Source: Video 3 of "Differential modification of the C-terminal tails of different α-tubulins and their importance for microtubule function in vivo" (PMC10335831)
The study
The authors examine TTLL5, an enzyme of the family that adds glutamate side chains to tubulin tails, in Drosophila ovaries and wing nerves, using mutants, a rescue construct and overexpression.

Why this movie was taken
It is one of a set of five (control, two mutants, rescue, overexpression) filming the movement of cytoplasm inside living stage 10B oocytes. Here the females carry TTLL5 E517A, a point mutation in a conserved residue predicted to contact ADP/ATP, over a deficiency that removes the gene. Egg chambers were dissected in halocarbon oil and imaged in transmitted light (called bright-field in the methods, DIC in the text) with a 60x objective on a spinning disk microscope. There is no fluorescent marker; vesicles in the cytoplasm serve as natural tracers. Two oocytes are filmed; the first and last frames show different ones, so they probably follow one another, with the clock restarting. Methods state one image every 2 s for 2 min; the printed clock starts at 00:00 and reads 02:58 (apparently min:s) at the end. No scale bar is visible.

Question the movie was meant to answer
How do vesicles and cytoplasm move in oocytes of this genotype, in what directions, and is the pattern the same across the oocyte?

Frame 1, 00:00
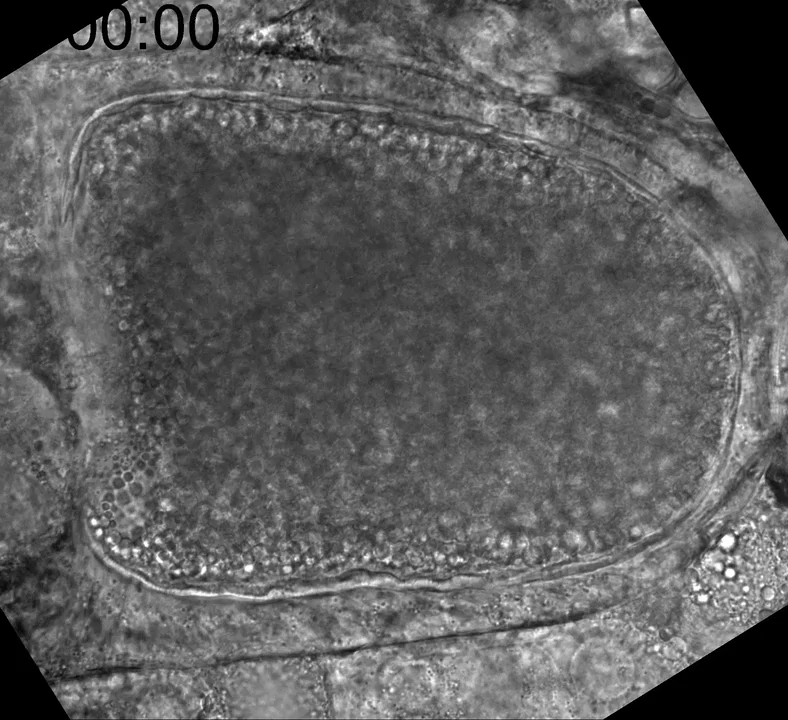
The oocyte is a single large cell, with its anterior face against the nurse cells that supply it and its sides and posterior wrapped by columnar follicle cells. A double refractile line between oocyte and epithelium is probably the forming eggshell layers. Vesicles, probably mostly yolk and endocytic organelles, crowd beneath the lateral cortex, while the deeper, yolk-laden ooplasm scatters light and looks dark and mottled. Larger round droplets, perhaps lipid, cluster in one anterior corner.

In wild-type oocytes, ooplasmic streaming becomes fast and cell-wide around stage 10B. Other work shows that kinesin-1 drives it by carrying cargo, which drags cytoplasm along, and by sliding free microtubules against cortically anchored ones. Streaming mixes ooplasm and helps deliver posterior determinants. Glutamate chains on tubulin tails can alter motor behaviour, so this experiment asks whether losing TTLL5 activity changes the flow. E517A should impair ATP-dependent catalysis, and the deficiency leaves no normal copy.

The oocyte appears intact, with a smooth boundary, a continuous follicular layer and nurse-cell material still beside it, consistent with 10B before nurse cells finish emptying. The mutation has therefore not prevented growth or gross organization. Vesicle layering alone cannot reveal flow; direction and speed must come from later frames.

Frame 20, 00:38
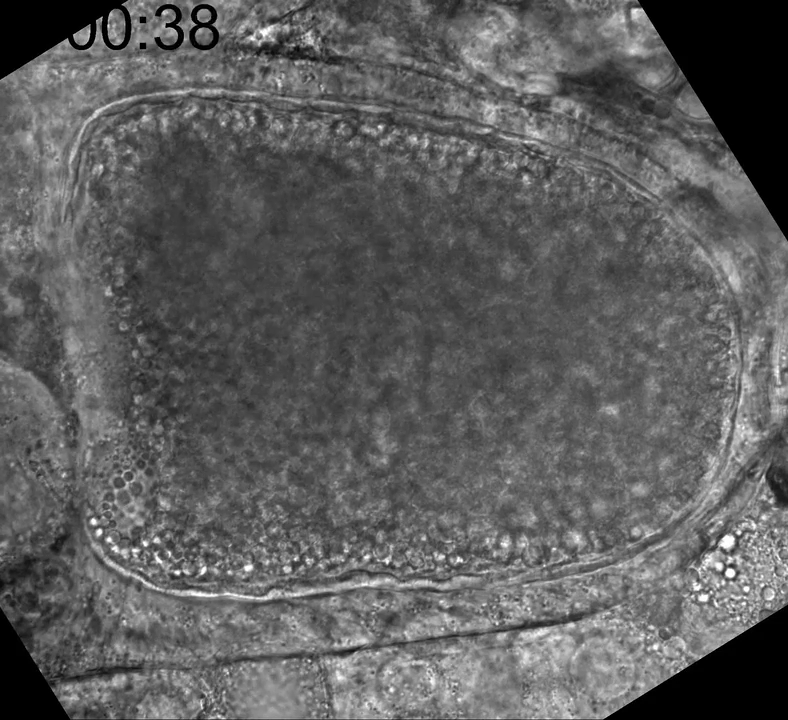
The ooplasm circulates slowly, but only in the anterior half of the cell. Behind the anterior face, material drifts from the droplet side toward the opposite corner, turns posteriorly along that side, crosses back a little short of mid-length, and returns anteriorly along the droplet side. This is one coherent loop, hard to see by eye because even its faster parts advance only about 2 µm in these 38 s, if the oocyte is about 150 µm long, as is usual at 10B (PMC13622435). The vesicles beneath both lateral cortices, those touching the anterior face, and bright patches in the posterior ooplasm keep their places.

Wild-type streaming is reported at 100–400 nm/s (PMC7616086), which would carry tracers roughly 4–15 µm in this time. Neighbouring regions here follow one another round a loop, so the forces are aligned well enough to organize flow locally. What is missing is speed and recruitment of the posterior half. Less-glutamylated microtubules might weaken kinesin-1 output in this way, but slightly early staging or dissection stress could too. The quiet cortical layer says little by itself, because flow is expected to slow beside a wall.

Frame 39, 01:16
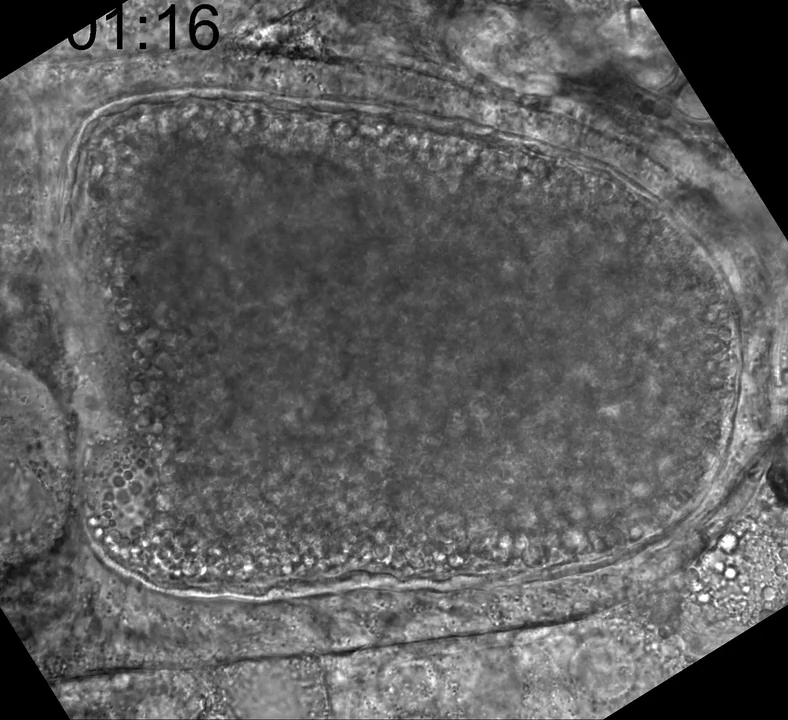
The oocyte keeps its slow anterior loop, running in the same direction as before: from the droplet side along the inside of the anterior face, posteriorly along the opposite side, then back across and anteriorly along the droplet side. Its faster parts again cover about 2 µm in 38 s. The vesicles that touch the face keep their order, whereas those one or two vesicle widths deeper change neighbours as the loop carries material past them. More sharply focused vesicles gather on that inner side, probably brought by this flow or lifted into focus.

A bright patch near the loop's posterior edge loses its sharp outline but hardly moves, as expected where the flow dies away. A more posterior patch and the lateral cortical vesicles hold position, so the flow ends abruptly near mid-length and does not fade gradually over the whole cell.

A loop that holds its direction suggests a steady, organized drive, probably kinesin-1 pulling on aligned microtubules, rather than random local stirring. The drive is either weak or resisted by stiff cytoplasm farther back; the movie reports neither motors nor cytoskeleton, so it cannot separate these.

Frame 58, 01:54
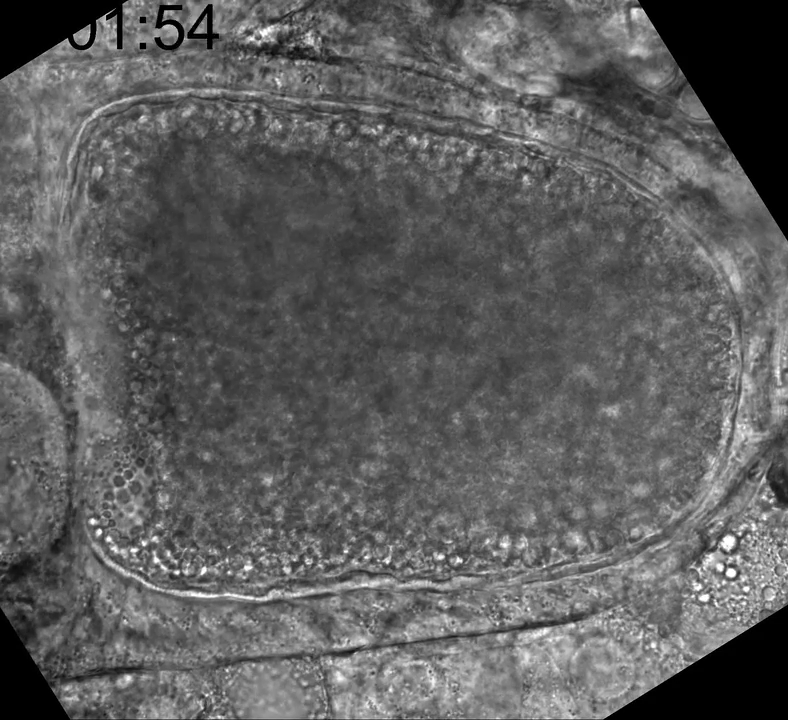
The oocyte continues the same one-way loop in its anterior half. Over nearly two minutes it has neither reversed nor spread posteriorly, and its speed has stayed near 30–50 nm/s if the cell is about 150 µm long. The mottling behind the anterior face is replaced because the loop sweeps it toward the corner opposite the droplets; material along the droplet side meanwhile moves anteriorly. The sharply focused group inside the face becomes less distinct, so its earlier gathering was a passage along the flow or through focus rather than lasting accumulation.

The lateral cortical vesicles have kept their order, and a bright posterior patch has not measurably moved. The droplet cluster in the anterior corner also holds together although the loop passes beside it, so it is probably anchored or lies in the slow layer against the wall.

This ooplasm is therefore streaming, but slowly and in only part of the cell. Reduced tubulin glutamylation could weaken the motors that would extend the loop; slightly early staging, when flows are still smaller than the cell, could look similar. The smooth, stable outline gives no sign of gross damage.

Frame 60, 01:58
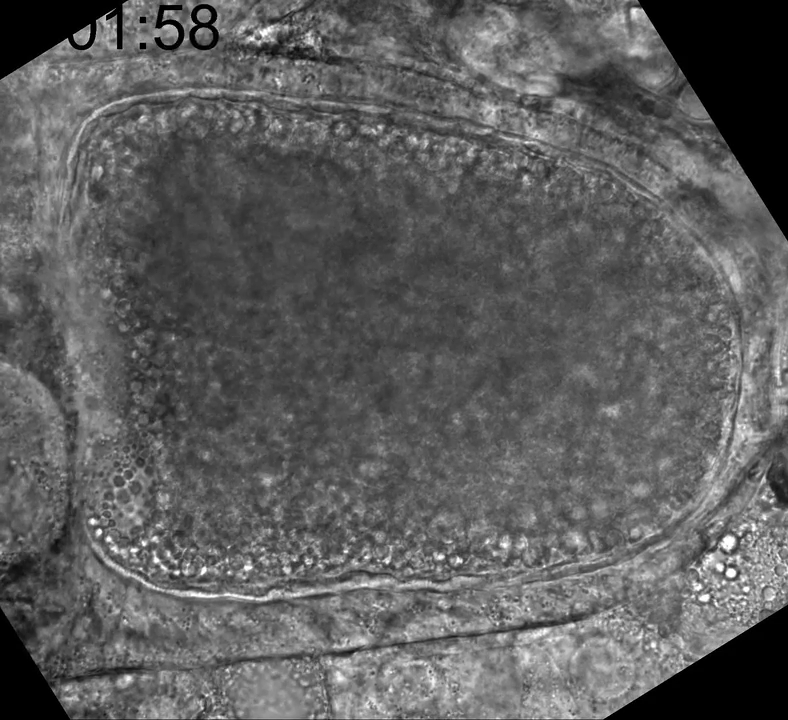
The ooplasm does not visibly reorganize over these 4 s. Vesicles along the anterior face, the neighbouring droplets and the lateral cortical vesicles keep their places and neighbours. The deeper mottling shifts by only about 0.1–0.2 µm, too little to follow by eye, yet the shifts in the anterior half still point mostly around the loop established over the preceding two minutes. The circulation is therefore slow and continuous rather than a series of rapid jumps.

So short an interval says little about how this flow compares with wild type: fast streaming at a few tenths of a micrometre per second would move a vesicle only about 1 µm. The case for slow, anteriorly confined flow in this oocyte rests on the nearly two-minute record.

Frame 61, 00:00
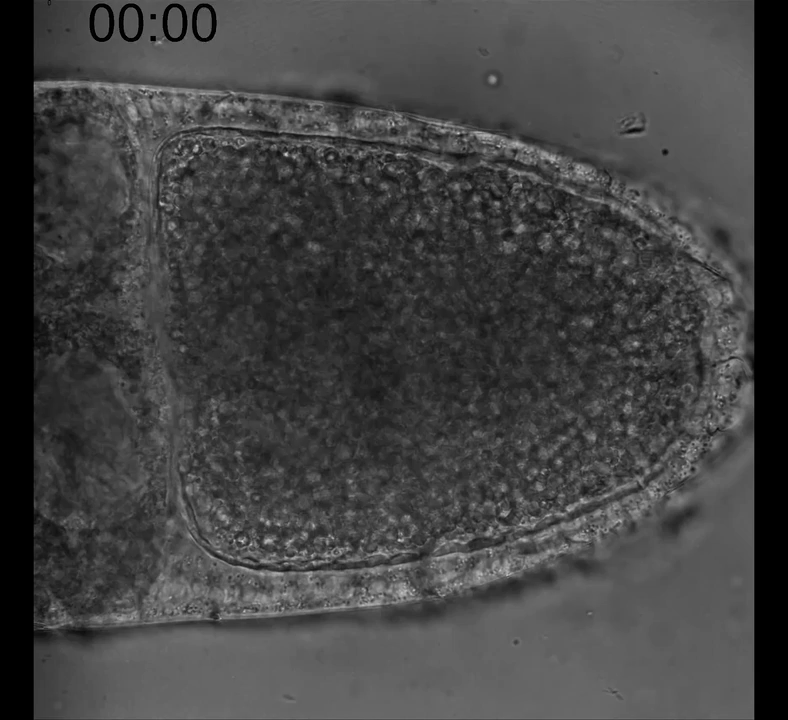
The movie now turns to a second oocyte of the same genotype, so its differences from the last frame are between cells, not responses over time. Its nurse cells remain large beside a nearly straight anterior face, and a pale layer, thickest at the corners, probably includes follicle cells moving inward to cover that face. This fits 10B before nurse-cell emptying. Thick follicle cells and a refractile boundary, probably forming eggshell, enclose the sides and posterior.

The vesicles are less restricted to a cortical rim than in the first oocyte: distinct ones extend deep into the ooplasm, especially laterally and posteriorly, leaving a darker anterior-central region. No comparable droplet cluster occupies an anterior corner. Stronger mixing could spread vesicles this way, but focal depth, compression or individual variation could too. One image cannot show flow; these well-resolved vesicles should reveal whether the first oocyte's slow anterior loop and still posterior recur.

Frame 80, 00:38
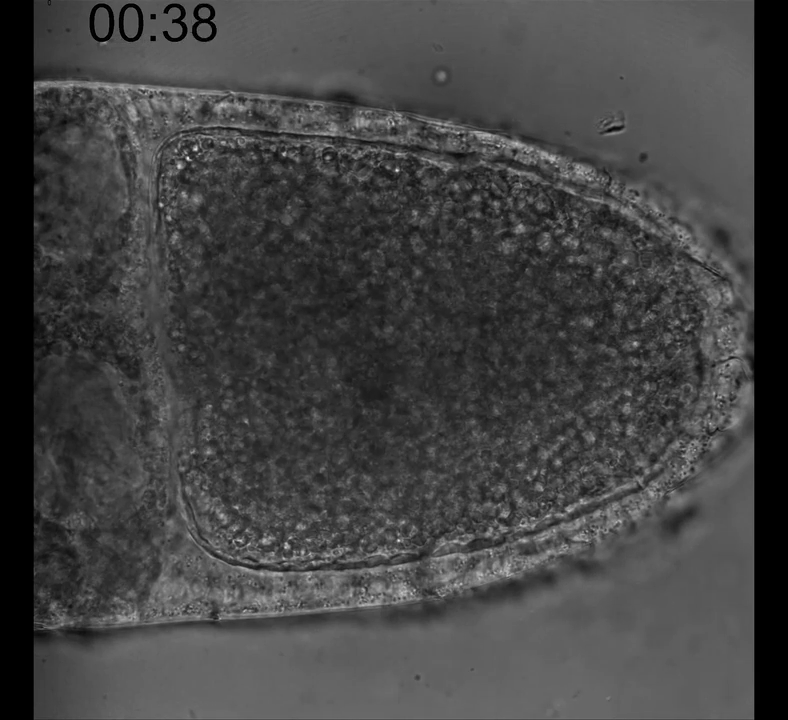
The second oocyte circulates its anterior ooplasm as two counter-rotating eddies, one on each side of the long axis. Vesicles and mottling move along the inside of the anterior face from both corners toward its middle, meet there, and turn posteriorly as a central stream. The stream spreads sideways before or near mid-length and returns anteriorly along both lateral sides. The faster limbs cover about 3 µm in 38 s, or 80–90 nm/s if the cell is 150 µm long, slightly below the 100–400 nm/s reported for wild-type streaming (PMC7616086).

A bright patch deep in one eddy creeps obliquely toward the face and the nearer lateral side, as that eddy's deep limb should carry it. Vesicles lining the face itself barely move.

In the posterior half, well-resolved vesicles keep the same neighbours, even those far inside the cortex. Two oocytes now share slow, organized flow in front and near-stillness behind, which makes individual damage less likely. Kinesin-1 forces are probably aligned anteriorly, but too weak, or too strongly resisted by the cytoplasm, to drive the rest of the cell. Slightly early staging could still contribute.

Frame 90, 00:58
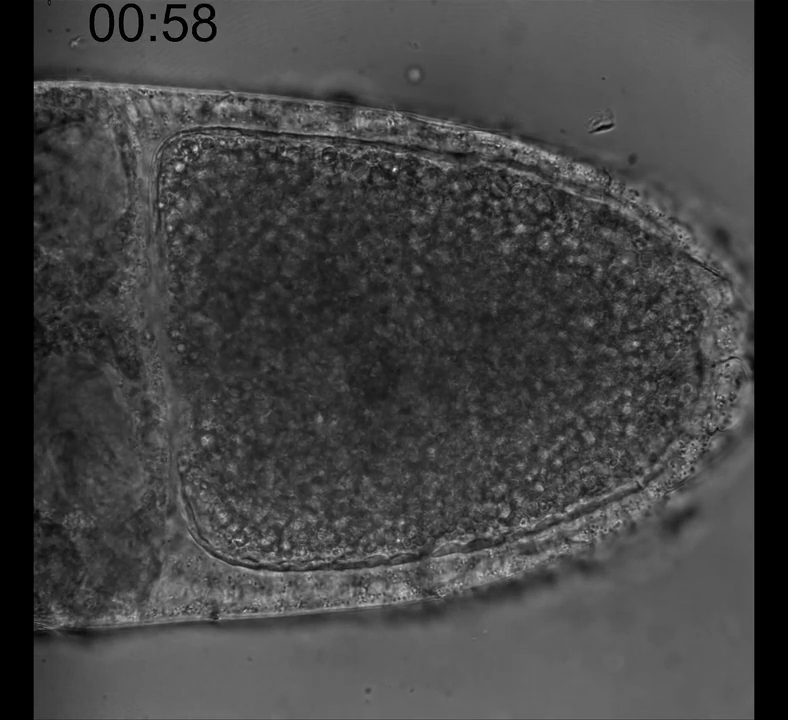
The second oocyte keeps both anterior eddies turning in the same directions and at the same speed. The face limbs still converge on the middle, the central stream still runs posteriorly, and the lateral limbs still return anteriorly; posterior vesicles and the lateral cortical layer hold their positions.

Two small patches in one eddy become brighter. The one near the face creeps along it, away from its nearer corner, by about one vesicle width in these 20 s; the deeper one shifts by a fraction of that, toward the posterior and the lateral side. Their opposite drifts fit the two limbs of one rotating eddy, so they are being carried as well as coming into focus. In the opposite anterior corner, several sharply bright vesicles fade, leaving one round vesicle conspicuous, probably as others leave the focal plane.

The faster limbs advance nearly 2 µm here, against roughly 2–8 µm for published wild-type speeds. Neighbouring vesicles do move together, so anterior forces are aligned; the deficit is in speed and extent. Weak kinesin-1 output could explain both, with staging still possible.

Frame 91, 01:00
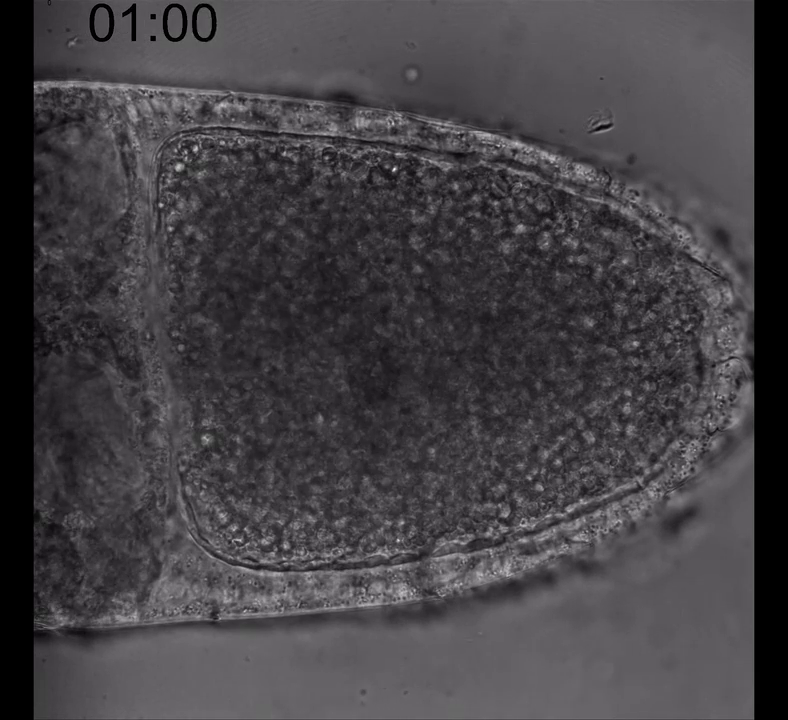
The second oocyte does not visibly reorganize over these 2 s. The round vesicles lining the anterior face, those in the anterior corners and the two recently brightened patches behind the face keep their neighbours, as do the lateral and posterior vesicles. The anterior ooplasm nevertheless advances by about 0.1 µm in the eddies' established directions, so the circulation is continuing even though a single step is almost invisible. The persistence of the two patches suggests they are real vesicles or clusters rather than one-frame flicker.

This step argues only against rapid, long jumps by the resolved vesicles at this moment. Even wild-type flow of a few tenths of a micrometre per second would move a tracer about half a micrometre, probably less than a large vesicle's width. The comparison with wild type therefore depends on the longer intervals.

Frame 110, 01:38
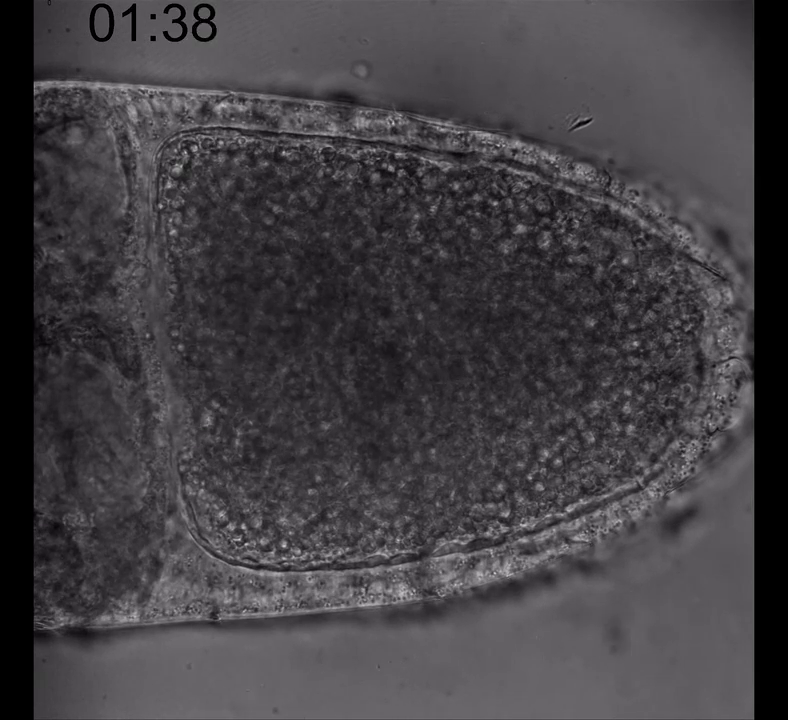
The second oocyte continues to turn both anterior eddies, and individual vesicles now make the movement easy to see. A bright cluster beside the face creeps steadily along it, away from the nearer corner, by about one and a half vesicle widths, or 4 µm if the cell is 150 µm long, and slows in the last few seconds as it nears the middle, where the two face limbs meet. It had been moving the same way before 01:00, so this is one stretch of a continuous track. The deeper patch drifts by somewhat less in nearly the opposite direction, toward the posterior and the lateral side, as the inner limb of the same eddy should carry it.

The matching eddy on the other side keeps its opposite sense of rotation, and the stream between them still runs posteriorly. Vesicles touching the middle of the face and those in the posterior ooplasm hold their places.

Drift that differs over such short distances is therefore ordered rotation, not separate pulls. Kinesin-1 is probably active and locally coordinated here, but does not recruit the whole cell. That fits weakened streaming, though early staging remains possible.

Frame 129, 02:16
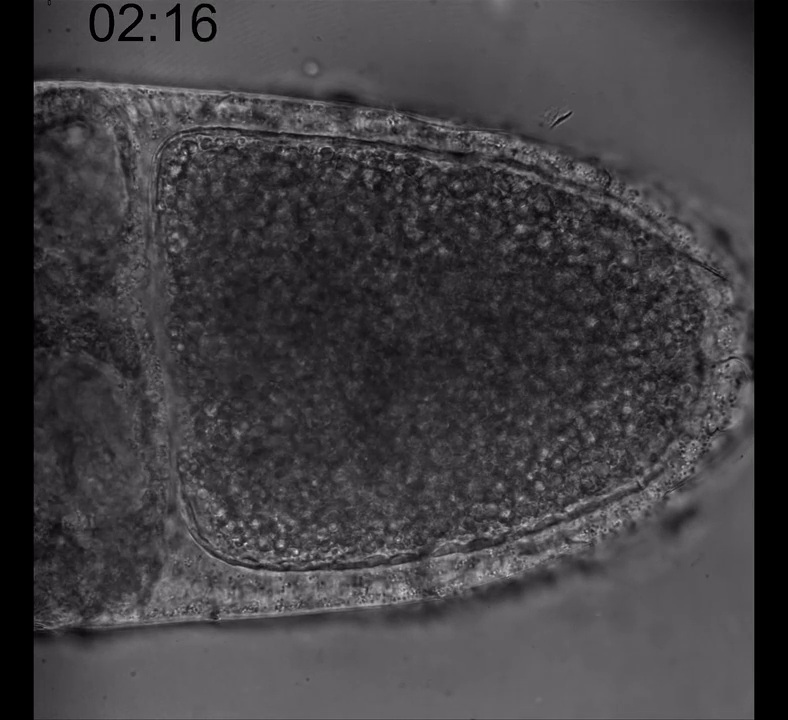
The second oocyte's two anterior eddies keep turning at almost the same speed, even though the bright cluster beside the face has stalled. The cluster moves by less than a vesicle's width over these 38 s and grows much less distinct, close to the point where the two face limbs meet and turn posteriorly. Flow along the wall is expected to be slow at such a meeting point, and material there can leave the focal plane, so the stall is probably local. Nothing suggests that the circulation as a whole has stopped: the deeper patch goes on drifting laterally by about a vesicle width while it fades, the central stream still runs posteriorly, and both lateral sides still carry material anteriorly.

Vesicles in the posterior ooplasm keep their neighbours, and those touching the middle of the face hold position. The boundary between moving and still cytoplasm remains near mid-length.

Sustained rotation points to a steady drive, probably kinesin-1 on microtubules that keep their arrangement for minutes, rather than to motors that engage intermittently. Slightly early staging remains possible, and motion in depth would go uncounted.

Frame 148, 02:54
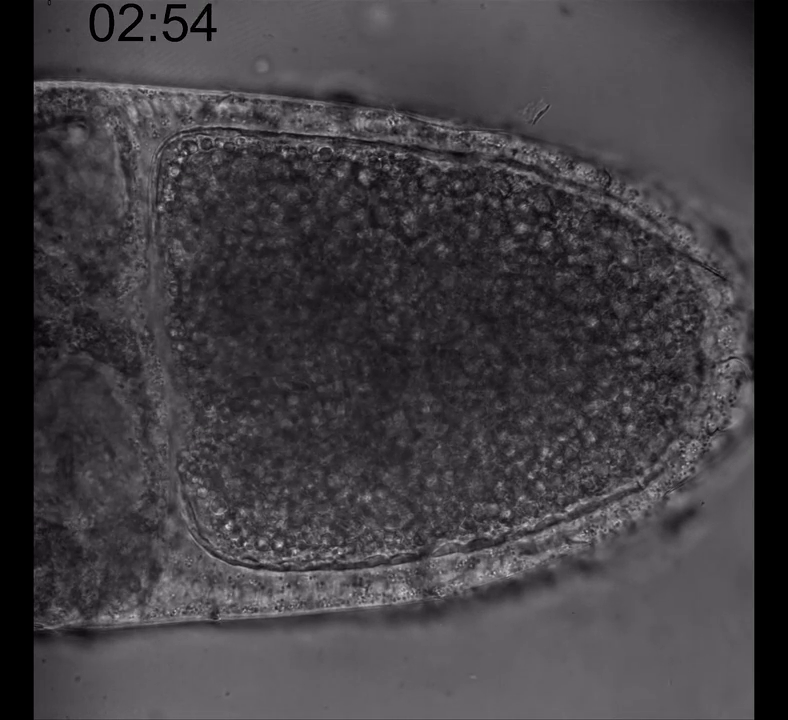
The second oocyte ends the interval with the same pair of anterior eddies, unchanged in direction and still covering about 3 µm in 38 s in their faster limbs. Over the same time, vesicles in the posterior ooplasm and those touching the middle of the anterior face hold their positions and neighbours, to within a few tenths of a micrometre. Flow at published wild-type speeds would have displaced them by roughly 4–15 µm.

More round vesicles become distinct along the lateral edge of the dark anterior region. The lateral limb of the eddy moves anteriorly there, so they may have been carried in, or have risen into focus.

The nurse cells remain large, so dumping has not visibly begun. A central stream leaving the anterior face could in principle be fed by slight inflow from the nurse cells, but the first oocyte's single loop has no such stream, so inflow alone would not explain both. Across both oocytes the pattern fits kinesin-1 forces that organize slow flow anteriorly without moving the whole ooplasm; attributing that to lost TTLL5 activity needs the control and rescue movies.

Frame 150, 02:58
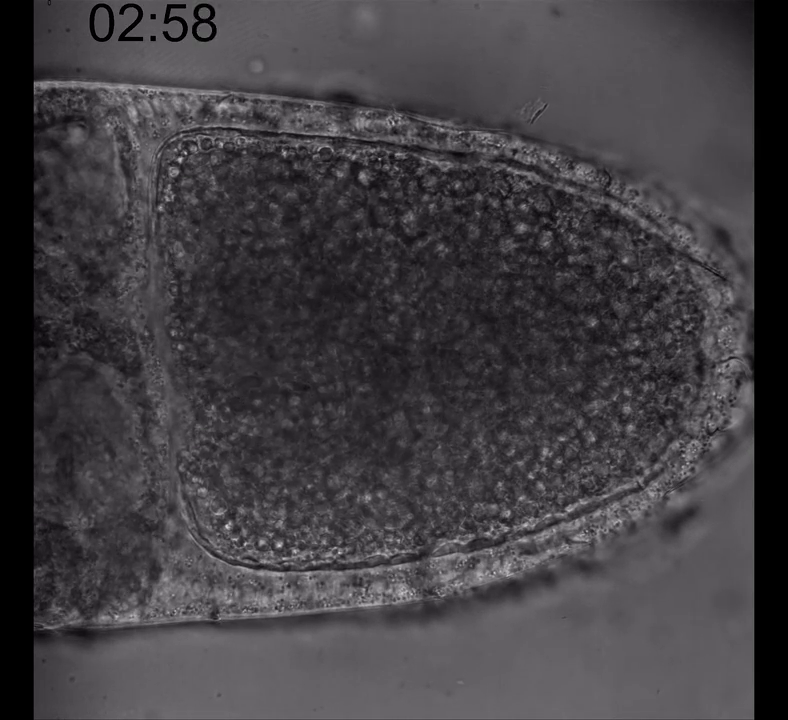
The second oocyte does not visibly reorganize over these last 4 s. Vesicles in the posterior and lateral cortical ooplasm, including clusters just beneath the posterior-lateral cortex, keep their positions and neighbours, as do those touching the anterior face. The anterior ooplasm advances by only a few tenths of a micrometre, still in the directions of the two eddies. Wild-type flow of a few tenths of a micrometre per second would carry a tracer only about 1 µm in this time, so the short step adds little by itself.

Over the full three minutes, two counter-rotating eddies turned steadily in this oocyte's anterior half, while its posterior vesicles stayed nearly fixed. The first oocyte behaved similarly, with one slower loop in place of a pair. Kinesin-1 forces are therefore probably present and coordinated anteriorly, but too weak, or met by too stiff a cytoplasm, to move the whole ooplasm. Slightly early staging and motion in depth remain alternatives, and neither oocyte shows microtubules or tubulin glutamylation directly.

